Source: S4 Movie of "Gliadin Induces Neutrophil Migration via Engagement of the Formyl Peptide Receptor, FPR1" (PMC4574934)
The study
The authors ask how neutrophils are involved in the early host response to gliadin, the gluten component that triggers celiac disease, using mouse gut tissue, live imaging in mice, and migration tests on isolated mouse and human neutrophils.

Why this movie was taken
It tests neutrophils isolated from the blood of healthy human donors in an EZ-TAXIScan chemotaxis chamber. There appears to be no fluorescent marker; cells are seen in transmitted light. Four labelled panels: PT-Water (top left) and PT-Zein (top right), both negative controls; fMLP (bottom left; fMet-Leu-Phe, a classical neutrophil chemoattractant, 100 nM); PT-Gliadin (bottom right). PT means pepsin/trypsin-digested; PT preparations were used at 1 mg/mL. In each panel two horizontal lines border a clear field, with cells gathered at the upper line in the first frame. The side holding the stimulus is not stated. One frame every 15 s, recorded for about 30 min at 37°C; no clock or scale bar.

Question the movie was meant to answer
How do human neutrophils behave over time with each of the four stimuli, and do the panels differ?

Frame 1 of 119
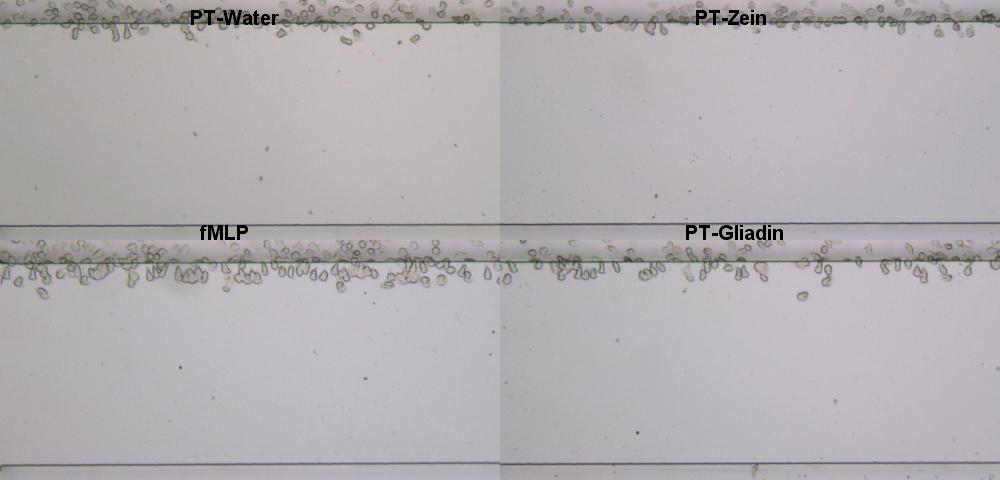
Human blood neutrophils are waiting at the edge of a shallow channel, and the test is whether a soluble stimulus makes them polarize and cross it. In this type of chamber, cells are usually lined up on one side and the stimulus diffuses from the opposite well. The side isn't stated here, but the empty field ahead of the cells fits that layout. From other work, fMLP binds the Gi-coupled receptor FPR1, and the signal drives actin assembly at the front through PI3K and Rac, while RhoA and myosin contract the rear. fMLP thus shows what competent cells can do. Zein, a maize protein digested the same way, and the PT-water blank test whether any gliadin effect comes merely from peptides or leftover digestion reagents.

At this moment most neutrophils are still at the start, many of them round behind the border, and no panel has cells in mid-channel. In fMLP an almost continuous row has already entered the channel, many cells elongated or irregular, and PT-gliadin has a sparser row with one cell further ahead. Fewer cells are past the border in the controls, especially zein. This may be an early response, but uneven loading or cells pushed in during filling could also explain it, and one frame cannot show directed movement.

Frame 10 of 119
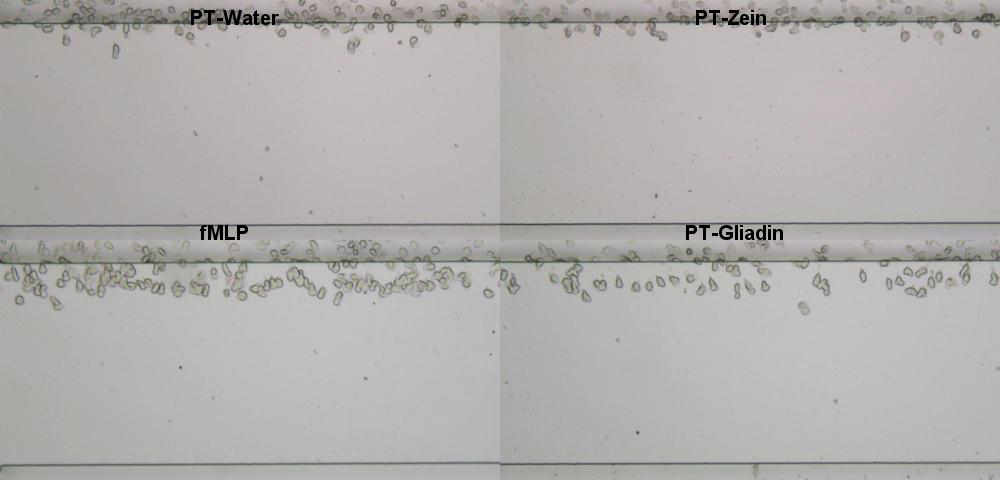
Neutrophils facing fMLP and PT-gliadin are now crawling into the channel, which favours a real response over the loading artefact considered earlier, though uneven loading may still have set their head start. Over about 2 min, the leading rows in both panels move roughly one cell length or more away from the border. The advance is gradual, and many cells are elongated or irregular. Specks in the same channels stay put, arguing against bulk flow, although they could be stuck to the glass.

The neutrophils probably sense a gradient from the far side and keep actin assembly on that side while myosin retracts their rears. More cells advance in fMLP, but the gliadin cells move a similar distance, so the panels may differ more in recruitment or loading than in speed.

Most PT-water and PT-zein cells remain near the border. One elongated water cell moves clearly ahead, probably basal random motility. The receptor gliadin acts through cannot be read from these frames.

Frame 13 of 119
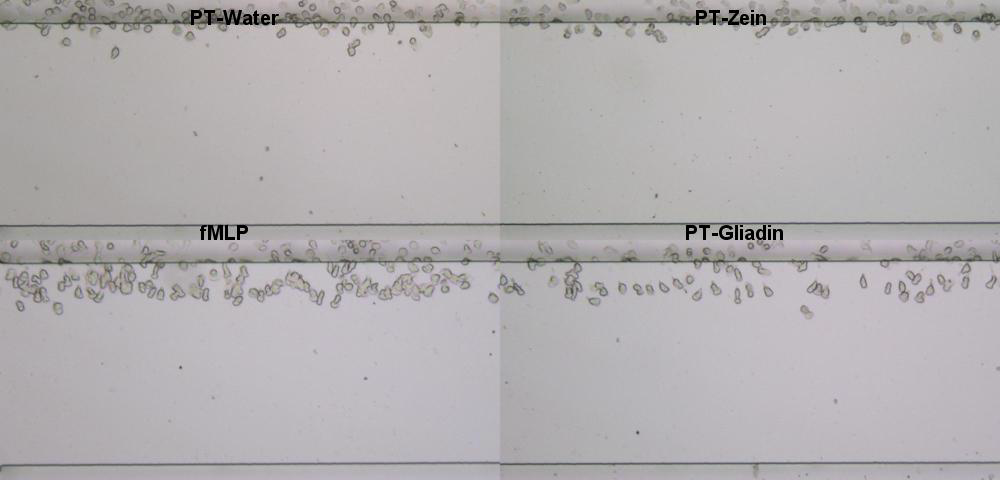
Neutrophils facing fMLP and PT-gliadin keep crawling in the same direction, so this looks like sustained migration and not a single push at loading. Over 45 s, the foremost cells in both panels gain about a third of a cell length. Several gliadin cells now have a broad end facing the channel and a narrow end toward the start line, and one touching pair separates as its members change shape. This fits cells driven by their own front-to-rear polarity, probably with actin pushing the broad front and myosin pulling in the narrow tail, although neither protein is visible here.

The gliadin row stays sparser than the fMLP row but keeps a broadly similar pace, supporting the earlier idea that the difference lies more in how many cells entered than in their speed.

PT-water and PT-zein cells shift or change shape at the border with little net advance. The leading water cell has barely moved on, which favours basal motility over attraction.

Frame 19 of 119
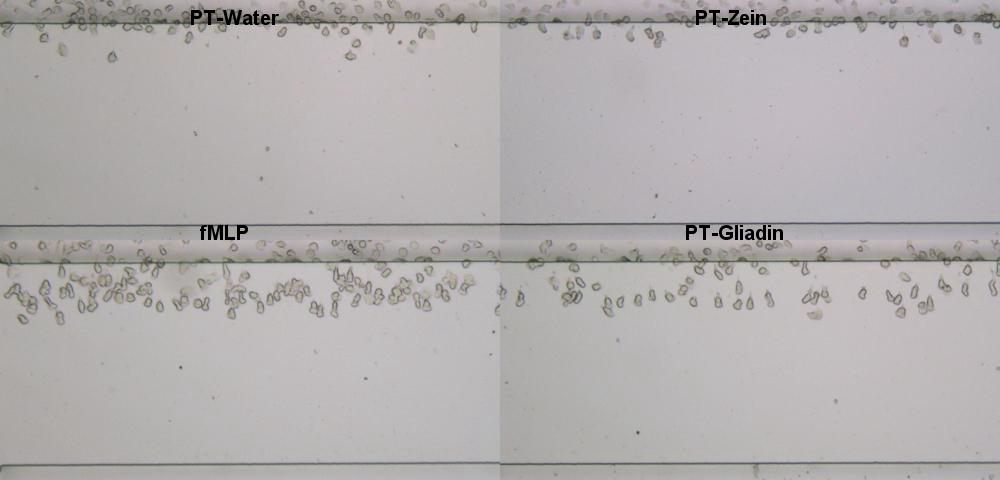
Neutrophils facing fMLP and PT-gliadin keep migrating, and recruitment from the start line continues behind the first row. Over 90 s, leading cells in both panels gain about three-quarters of a cell length, and the crowded fMLP row loosens into a deeper band of more separate cells. The former gliadin front-runner gains little and shifts sideways, so its neighbours nearly catch up. Each cell therefore seems to set its own pace, as expected if they polarize independently, and this again argues against flow.

One gliadin cell stretches from the border into the channel late in the interval, and others sit just inside as a second rank. These may have sensed the gradient later or needed longer to polarize and squeeze under the edge. Some advancing cells trail thin tails, probably membrane still stuck to the glass as the rear retracts.

A few PT-water cells creep slightly forward, but the leader has rounded and nearly stalled. PT-zein cells remain near the border, so digested protein alone does not reproduce the gliadin response so far.

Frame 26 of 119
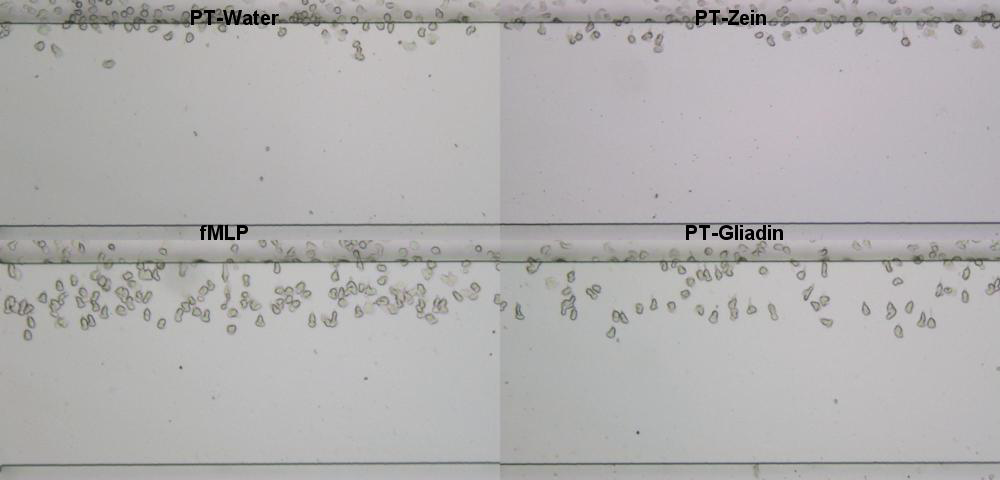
Neutrophils facing fMLP and PT-gliadin keep migrating steadily, and the differences between individual cells are growing. Over 105 s, many front cells gain about three-quarters of a cell length, while the fastest gliadin cells gain a little over one and break ahead of their row, about a third of the way across. Former laggards thus become leaders, probably because cells differ in receptor number, adhesion or how long they hold polarity.

Follower cells keep entering too. One gliadin neutrophil stretches across the border, and a trailing cell catches up with a front-row cell until they touch. In fMLP, late entrants help deepen the band. In other work, chemotaxing neutrophils secrete LTB4, which forms a secondary gradient and draws in followers [PMC8262914]. That relay could contribute here, but delayed sensing of the original gradient would look the same.

The leading PT-water cell, which I described as nearly stalled, creeps forward about half a cell length, while its neighbours mostly shift sideways. PT-zein cells make no clear net advance, so the contrast with gliadin persists.

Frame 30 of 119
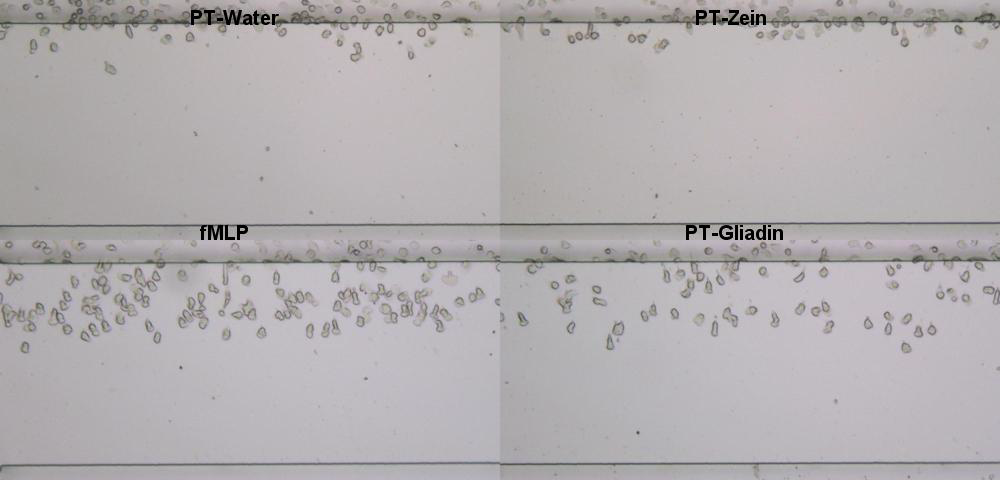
Neutrophils facing fMLP and PT-gliadin speed up: over 60 s, front cells in both panels gain about two-thirds of a cell length, against roughly 0.4 length per minute before. If the field between the lines is the 260 µm channel described for this chamber [PMC5374612], that is about 12 µm/min, within the 10–20 µm/min generally reported for crawling neutrophils. Cells in both negative controls also change shape more from frame to frame during this minute, so a warmer chamber or uneven frame timing could explain the faster pace as readily as a stronger cue.

In gliadin, the neutrophil stretched at the border releases it. Its rear shortens and the cell becomes compact just inside the channel, probably as myosin contraction detaches the tail. Overlapping front-row cells slide apart, and a trailing cell catches up with its neighbours. One sideways-stretched cell turns to point down the channel, suggesting that it can rebuild its front toward the stimulus. Some rounder neighbours barely move, so lost polarity or firm adhesion probably explains part of the spread.

The leading PT-water cell elongates and creeps forward less than half a cell length. PT-zein cells change shape without clear net advance, so motility there still lacks sustained direction.

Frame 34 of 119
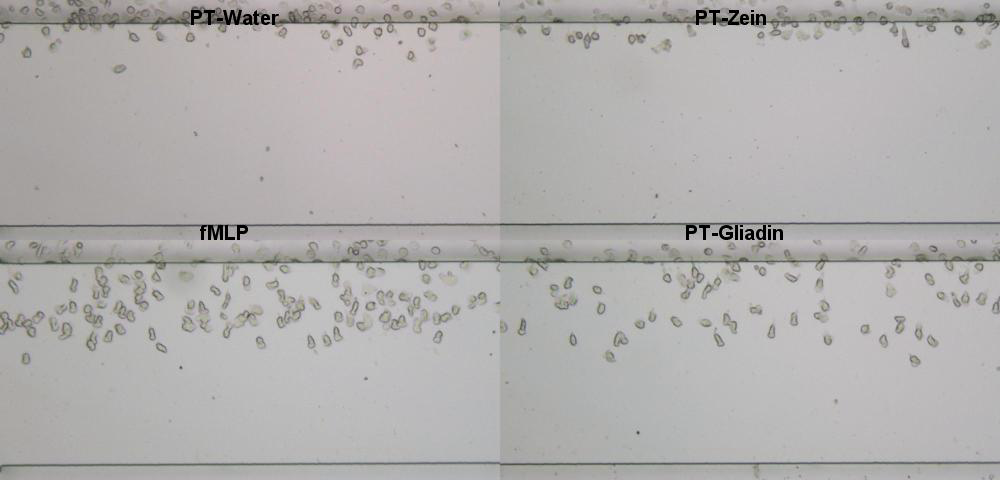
Neutrophils facing fMLP and PT-gliadin are holding their direction deep into the channel, with the leaders in both panels now nearly halfway across. Over 60 s, leading fMLP cells gain a little over half a cell length and leading gliadin cells about 0.8, so the faster pace holds. The leaders probably still read a usable gradient, with receptor recycling and adaptation keeping them sensitive as the concentration rises.

Persistence varies between cells in the same place. One leading fMLP neutrophil stalls, then becomes irregular and lies against the cells behind it, while its neighbours advance. Its polarity or adhesion probably failed, since the cue should be similar for all of them. One late gliadin cell moves clear of the border, so recruitment continues.

The leading PT-water cell turns and crawls parallel to the border, which strengthens the case for undirected basal motility. A PT-zein neutrophil elongates toward the channel without advancing. Zein cells can therefore polarize, but show no sustained migration.

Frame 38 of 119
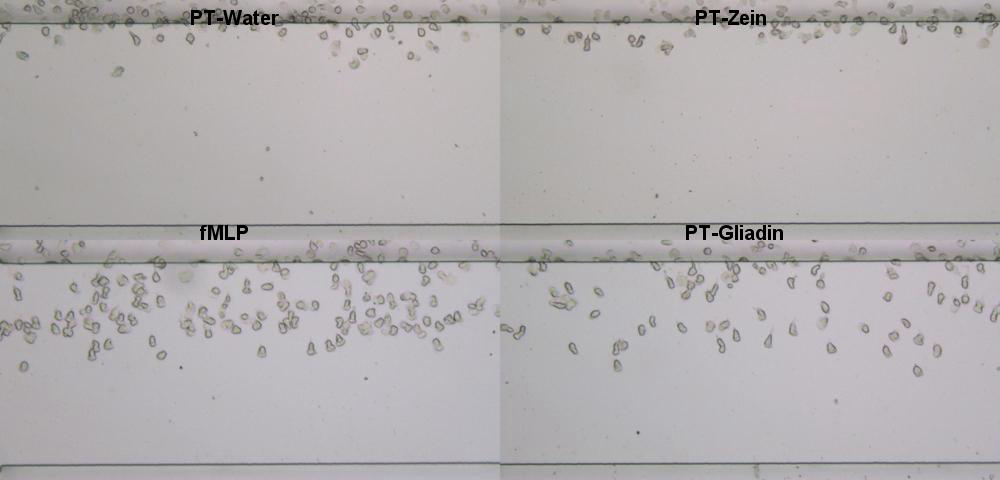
Neutrophils facing fMLP and PT-gliadin continue chemotaxis, and the leaders have now passed mid-channel. Over 60 s, leading gliadin cells gain about 0.6 of a cell length and leading fMLP cells about half, slightly less than in the minute before. The gap between panels is too small to call a speed difference. Toward the end of this minute cells in all four panels, controls included, begin to change shape less from frame to frame, which points to a shared cause and not to a failing cue. Deeper in the crowded fMLP band, many cells gain only about a quarter of a length, perhaps because neighbours block them or adhesion is stronger.

Two advancing gliadin neutrophils have a broad front and a narrow tail pointing back to the start. This supports continued front-rear polarity, with rear detachment probably setting part of each cell's pace. One cell nearby stays put, so the response remains uneven. Another front cell pulls ahead while two neighbours gather just behind it; these could be relay-guided followers, or simply cells on a shared path.

The leading PT-water cell changes shape but hardly moves. The elongated PT-zein cell shortens in place, so its polarity was transient and produced no migration.

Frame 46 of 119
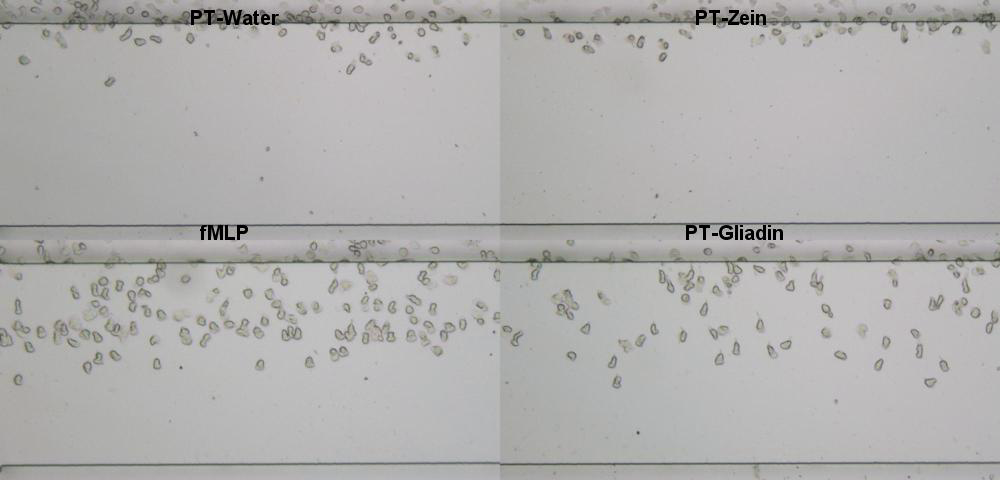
Neutrophils facing fMLP and PT-gliadin still migrate toward the far side, but more slowly. Over 120 s, front cells in both panels gain about 0.8 of a cell length, a little over half the pace of the preceding minutes and close to their pace before they sped up. Cells in both negative controls also change shape less from frame to frame, so the slowing is not specific to stimulated cells. Cooling or altered frame timing would affect every panel, whereas a flattening gradient or receptor desensitization should spare the controls. Some leading gliadin cells now crawl obliquely, while others hold a direct course.

Behind the fMLP front, several cells pack around pale, flattened neighbours, and a small gliadin group nearer the border also tightens with little advance. Cells might be attracting one another, as in LTB4-driven swarming, but crowding or adhesion to spread cells could produce the same clusters.

The leading PT-water cell crawls obliquely about one cell length, so this isolated control cell briefly matches the responders' pace. One PT-zein cell edges forward by less than a cell length. What distinguishes gliadin from the controls is therefore sustained migration by many cells.

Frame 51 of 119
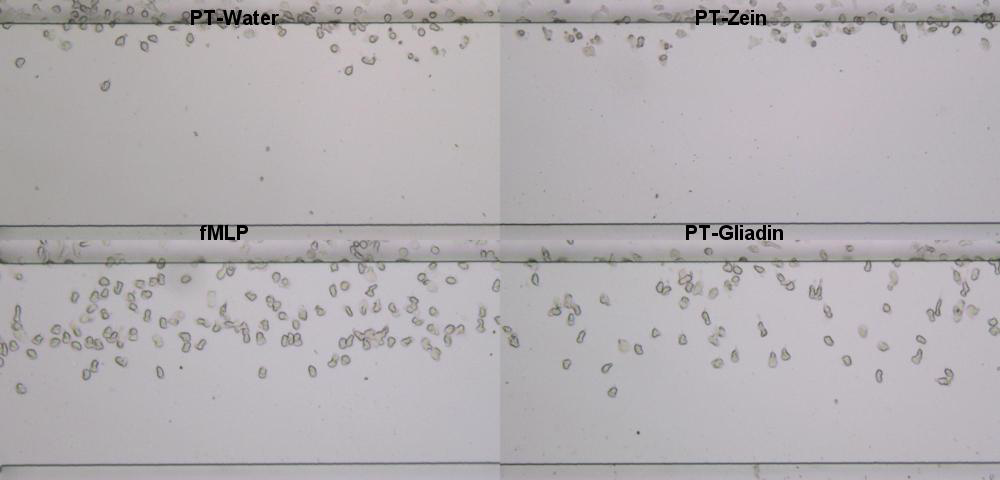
Neutrophils facing fMLP and PT-gliadin continue toward the far side at the slower pace already noted: over 75 s, front cells in both panels gain about half a cell length. The control cells are also still changing shape slowly for most of this interval, so a shared influence such as temperature or frame timing remains the simplest explanation.

One leading gliadin neutrophil crawls sideways for more than a cell length with almost no forward gain, until it touches a neighbour that is catching up. It has kept its motility while changing course, so either its steering toward the main cue weakened or the neighbour attracted it; a chance meeting is also possible. Another gliadin neutrophil crosses the border, so recruitment goes on.

In fMLP, a mid-channel group merges into a patch of irregular, flattened outlines and advances little. Strong spreading or neutrophil-to-neutrophil adhesion could hold these cells back.

The leading PT-water cell creeps less than half a cell length obliquely, and PT-zein cells make no clear net advance.

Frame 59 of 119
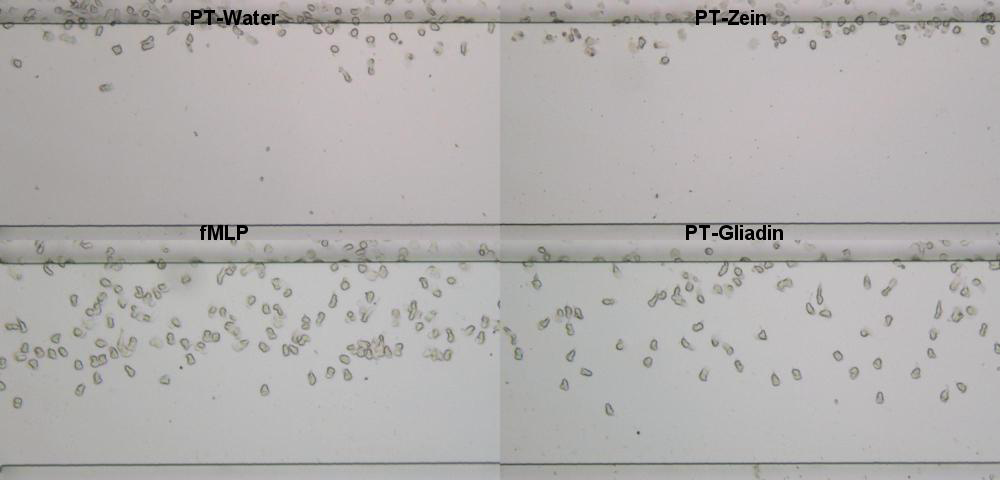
Neutrophils facing PT-gliadin pick up speed again: over 120 s their leaders gain about 1.2 cell lengths, while fMLP leaders gain about 0.6. This recovery argues against a gradient that has simply run down or receptors that have stopped responding. Control cells also change shape a little more than just before, so part of the rise may again be shared by all panels.

The leading gliadin pair that met earlier stays tangled for over a minute, changing shape, then separates into two cells that both continue forward. Contact was therefore reversible, which weakens lasting mutual attraction and better fits a passing encounter, though brief attraction is not excluded. Another front gliadin cell crawls over a cell length sideways, trailing a tail, with intact motility but poor forward steering. Nearer the border, one stretched neutrophil barely advances, its rear probably still adherent, while the cell that was crossing moves fully inside.

In fMLP, the spread mid-channel cluster persists and shifts less than the leaders, again suggesting adhesion or crowding.

The PT-water leader flattens sideways with almost no advance; two others creep about half a cell length. One PT-zein cell also gains about half a length.

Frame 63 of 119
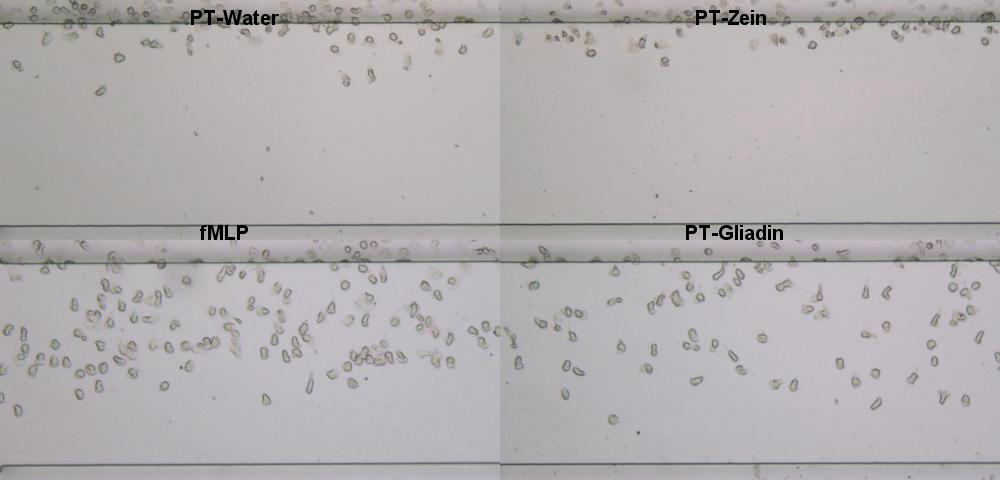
Neutrophils facing fMLP and PT-gliadin keep migrating: over a nominal 60 s, leaders in both panels gain about half a cell length, and the foremost gliadin cell gains almost one. Much of this comes in a single step in which control cells also change abruptly, probably a longer recording gap, so it says little about speed. The guiding cue still appears readable, since nearly all leaders move forward.

The spread fMLP cluster loosens into a row of more distinct cells that keeps up with the leaders. That corrects my view of it as a persistently held-back group and better fits reversible crowding or contact than lasting adhesion or swarming.

Nearer the border, gliadin cells differ in how they handle their rears. One stays in place with a narrow tail, probably still anchored; one stretched neighbour shortens into a compact, bent cell that gains about half a length, as expected if its rear lets go.

Several PT-water cells creep about half a cell length forward, as random motility from a crowded edge into empty space would allow. PT-zein cells make no clear net advance.

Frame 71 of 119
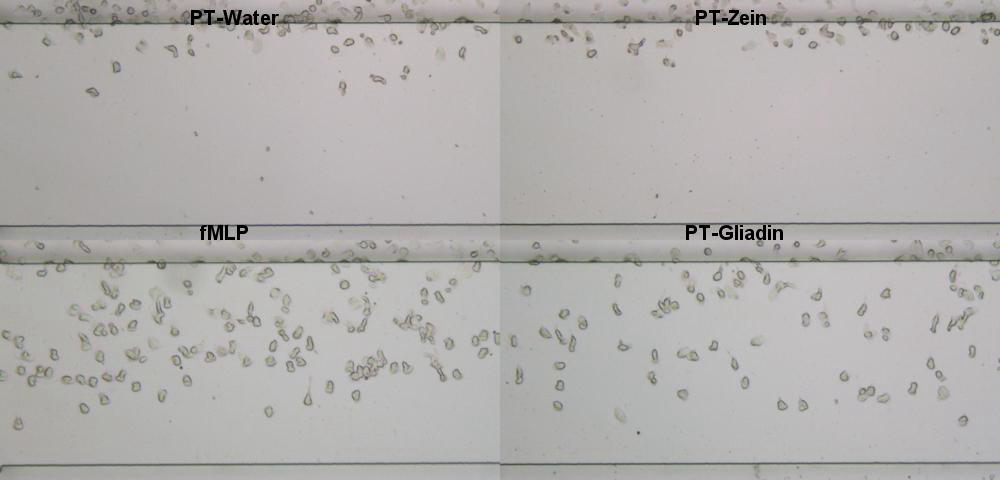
Neutrophils facing fMLP and PT-gliadin still migrate toward the far side, while contacts between them increasingly shape how they move. Over 120 s, fMLP leaders gain nearly one cell length and the fastest leading gliadin cells close to one and a half, so gliadin guidance persists. The foremost gliadin cell instead becomes pale and flattened and stops, probably because it spread and lost polarity while its neighbours kept theirs.

The loosened fMLP row packs into an irregular clump that still advances by over half a cell length. A second group forms behind it, and gliadin cells nearer the border also gather. My reading of simple reversible crowding was too narrow: adhesion, perhaps through activated Mac-1, or LTB4 attraction becomes plausible again, although neither is visible here.

One fMLP leader crawls on with a long thin tail, probably stuck at the rear.

A few PT-water cells gain about two-thirds of a cell length, while others drift or turn sideways. PT-zein cells make no clear net advance.

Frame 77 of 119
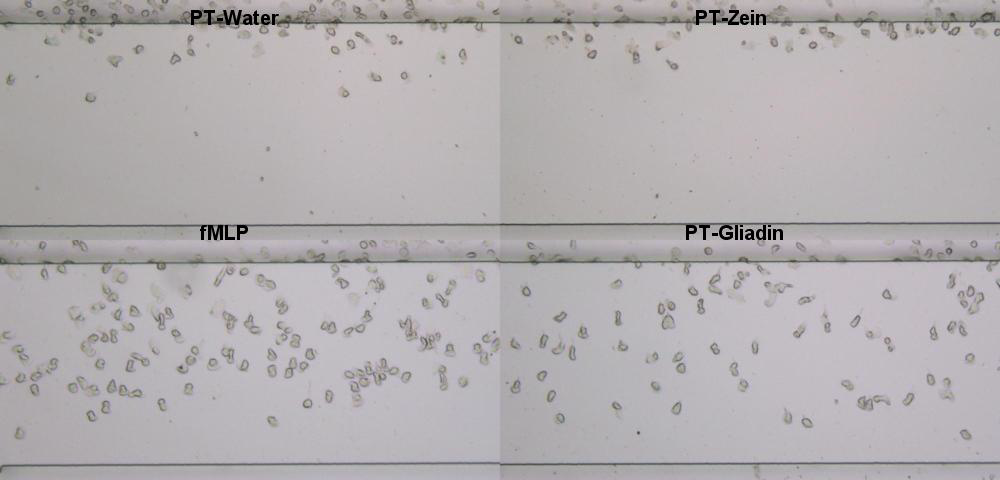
Neutrophils facing fMLP and PT-gliadin keep crawling toward the far side, and several contacts between them loosen. Over 90 s, gliadin leaders gain about 0.8 of a cell length and fMLP leaders about 0.6, so both groups still steer, without a clear difference in speed.

The packed fMLP clump opens into distinct cells while edging forward, and the gliadin group nearer the border also separates. This favours weak, reversible adhesion or crowding over stable swarming, although three leading gliadin cells meanwhile bunch together.

The long-tailed fMLP cell gains less than half a length and rounds up by the end, while a faint thread stays behind it on the glass. The tail was probably drawn out as a strand of membrane still stuck at the rear and is now being left behind. The flattened gliadin leader darkens and becomes compact, ending slightly further back. It therefore probably drew in its spread front, showing that flattening is reversible, but it has not yet resumed migration.

A few PT-water cells creep about half a length, while one turns sideways and slips back. One PT-zein cell also creeps about half a length.

